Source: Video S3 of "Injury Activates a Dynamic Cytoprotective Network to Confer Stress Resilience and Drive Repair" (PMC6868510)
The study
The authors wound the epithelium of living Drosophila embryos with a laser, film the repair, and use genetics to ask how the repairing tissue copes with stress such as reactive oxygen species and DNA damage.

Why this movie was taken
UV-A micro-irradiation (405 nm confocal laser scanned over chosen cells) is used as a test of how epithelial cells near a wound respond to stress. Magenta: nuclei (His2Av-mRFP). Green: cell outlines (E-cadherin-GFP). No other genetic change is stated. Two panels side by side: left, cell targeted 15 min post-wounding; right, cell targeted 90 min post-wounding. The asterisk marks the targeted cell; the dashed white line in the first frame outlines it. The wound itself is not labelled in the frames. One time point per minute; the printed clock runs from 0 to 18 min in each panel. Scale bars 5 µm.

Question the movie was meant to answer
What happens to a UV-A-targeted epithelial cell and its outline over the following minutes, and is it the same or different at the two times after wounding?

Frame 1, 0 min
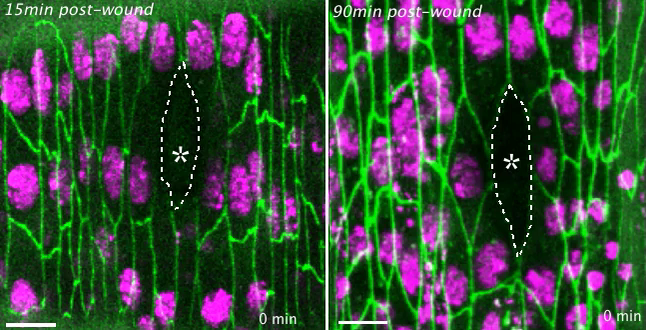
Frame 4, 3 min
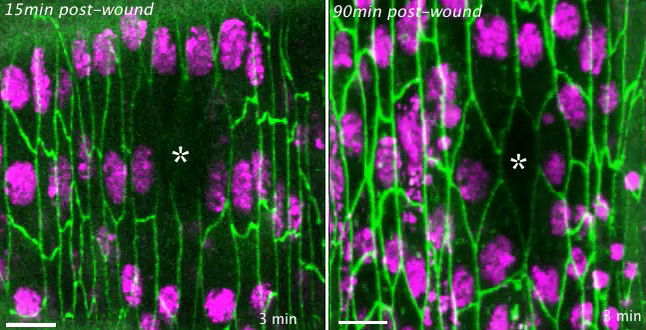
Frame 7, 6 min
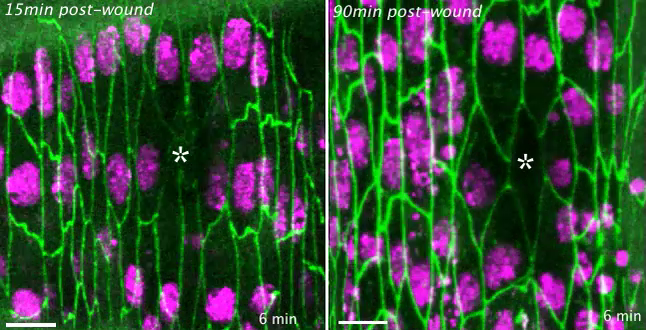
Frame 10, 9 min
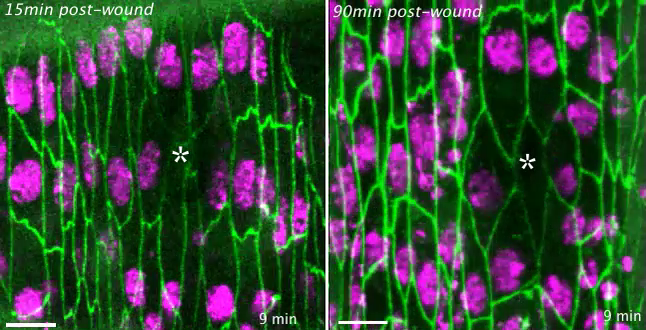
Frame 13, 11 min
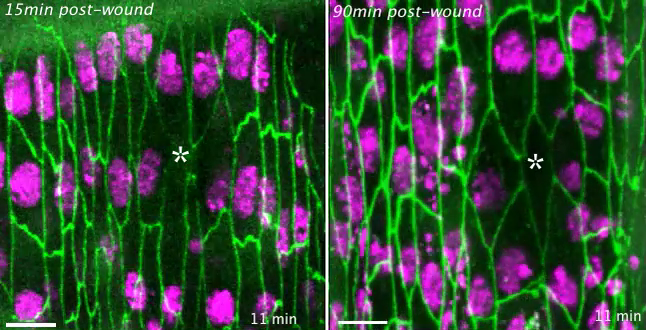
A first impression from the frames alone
The target's apex closes end to end along its long axis instead of by its flanks pinching together. Seen: the junction between the two neighbours above the target lengthens into its territory by about 8 µm, their nuclei follow by about 3 µm, and E-cadherin gathers from the lower tip. The flanking nuclei do not converge by a comparable distance. Inference: closure follows the tissue's elongation axis and is stronger from the upper end. The junction moves further than the nuclei, so the neighbours probably stretch their apices over the target as well as move. Alternatives are contraction of the target itself, anisotropic tissue tension, or a pull set by the unlabelled wound.

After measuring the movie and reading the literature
Dying cell closes from ends and sides together
As one UV-hit cell leaves the fly embryo skin, the cells above it reach far over its place, but its sides close in too, so the end-to-end look is mostly what a long, thin cell gives when it shrinks and rounds up.

Two limits come first. The claim of oriented closure needs targets lying at different angles to the tissue axis, and a force test; neither exists in these movies. And my own simpler claim, that length and width shrink in strict proportion, holds in only 1 of 2 targets that could be segmented.

In the 15 min tissue one UV-A-targeted epidermal cell loses its apex. The junction between the two neighbours above it advances about 8.5 µm raw between frames 2 and 16. Its bright, steep tip moves through the target's centre, so it is not merely E-cadherin recovering on an old outline. The nuclei above descend about 3 µm, but their row descends 1.3 to 2.3 µm as well. That the neighbours stretch over the target is a fair inference, not a measurement.

The contrast with 'flanks pinching together' does not hold. Flank nuclei hardly move, but flank borders were erased by the 405 nm scan. When they return, the upper-flank contacts are about 1.6 µm apart, where the drawn outline was 3.7 µm wide. The authors' outlines of this same cell narrow as they shorten. They are wider at the start and larger at 5 min than my readings, and lose length slightly faster by 10 min.

Three other targets lie in Video S2. The first keeps its axis ratio at 2.1 to 2.2 while both dimensions halve. The AnnexinV target goes from 84x35 to 63x32 px over frames 50 to 53, so length leads. The DHE target could not be segmented, but its lower end travels more than its upper, so stronger closure from above is not a rule. The 90 min cell stays open.

A long cell that shrinks and rounds up gives both patterns, and the paper says targets round up and delaminate. Rounding during extrusion is measured in larval fly epidermis, and uneven neighbour contributions are known in cultured epithelia. I put this ordinary account at about 70 %, and a true axis bias at 15 to 20 %. The wound lies to the right in Figure 2F, so a direct pull towards it fits the vertical movement poorly, in this one cell.

What is left is a description of a single cell: its upper neighbours make long new contact along its length. Unbleached membrane imaging of several targets, with length and width plotted as fractions and orientations varied, would settle whether the axis matters.

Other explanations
1) Closure oriented along the tissue axis beyond shape and rounding: for, AnnexinV target is length-led, the authors' outlines lose length slightly faster by 10 min, and the upper neighbours make the new contact; against, flanks also converge and the segmented unwounded target keeps its ratio. About 20 %. Needs targets with different axis orientations; none available.
2) Bleach recovery mistaken for movement: for, junctions beyond the drawn cell are bleached and fade back in, including the lower ones; against, a bright steep tip travels through the target centre and leaves new topology. About 5 % as whole cause; likely contributes at the lower end.
3) Direct pull by the wound: Figure 2F puts the wound to the right while the tip moves down. About 5 %; a 1-cell argument.
4) Upper end always leads: true for this target, but in the DHE target the lower tip rises about 45 px and the top falls about 27 px raw, frames 20-30, by eye on a drifting field.

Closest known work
Nearest, opened: PMC6868510 (source): same cell, rounding and shrinking outline shown; closure axis not analysed. PMC9233712 (opened, passages): perimeter and circularity measured in Drosophila extrusion; larval epidermal cells (n = 37) constrict with rounding and a purse string, notum cells do not round early; same question of shape during closure, different tissue and trigger. PMC7810754 (opened, passages): laser-induced apoptotic extrusion in MDCK with neighbour lamellipodia and discontinuous cables, so uneven closure is known in culture. Abstract only: PMC2657781 (junction proteins in apoptotic fly embryo epithelium), PMC5520696 (polar cells enveloped by neighbours). Left as new: only the description that one embryo target's upper neighbours make about 8 µm of new contact along its long axis; no mechanism and no rule.

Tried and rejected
Front finder on the upper junction: unreliable from frame 5. Dark-area segmentation of the unwounded target: leaks in frame 1 and jumps to another cell from frame 8, so only frames 2-7 used. Its raw upper-edge shift (41 against 22 px) includes 2.5-13 px local drift, so no leading end is claimed there. Blue-channel segmentation of the DHE target followed a bright central body, then leaked, so its width is untested. AnnexinV segmentation: frames 45-48 gave nothing, frame 49 was patchy, and from frame 54 the contour takes in material below, so frames 50-53 are used. Whole-panel phase correlation was patchy and replaced by nuclear tracks. My earlier claim that length and width shrink in constant proportion was narrowed after a check.

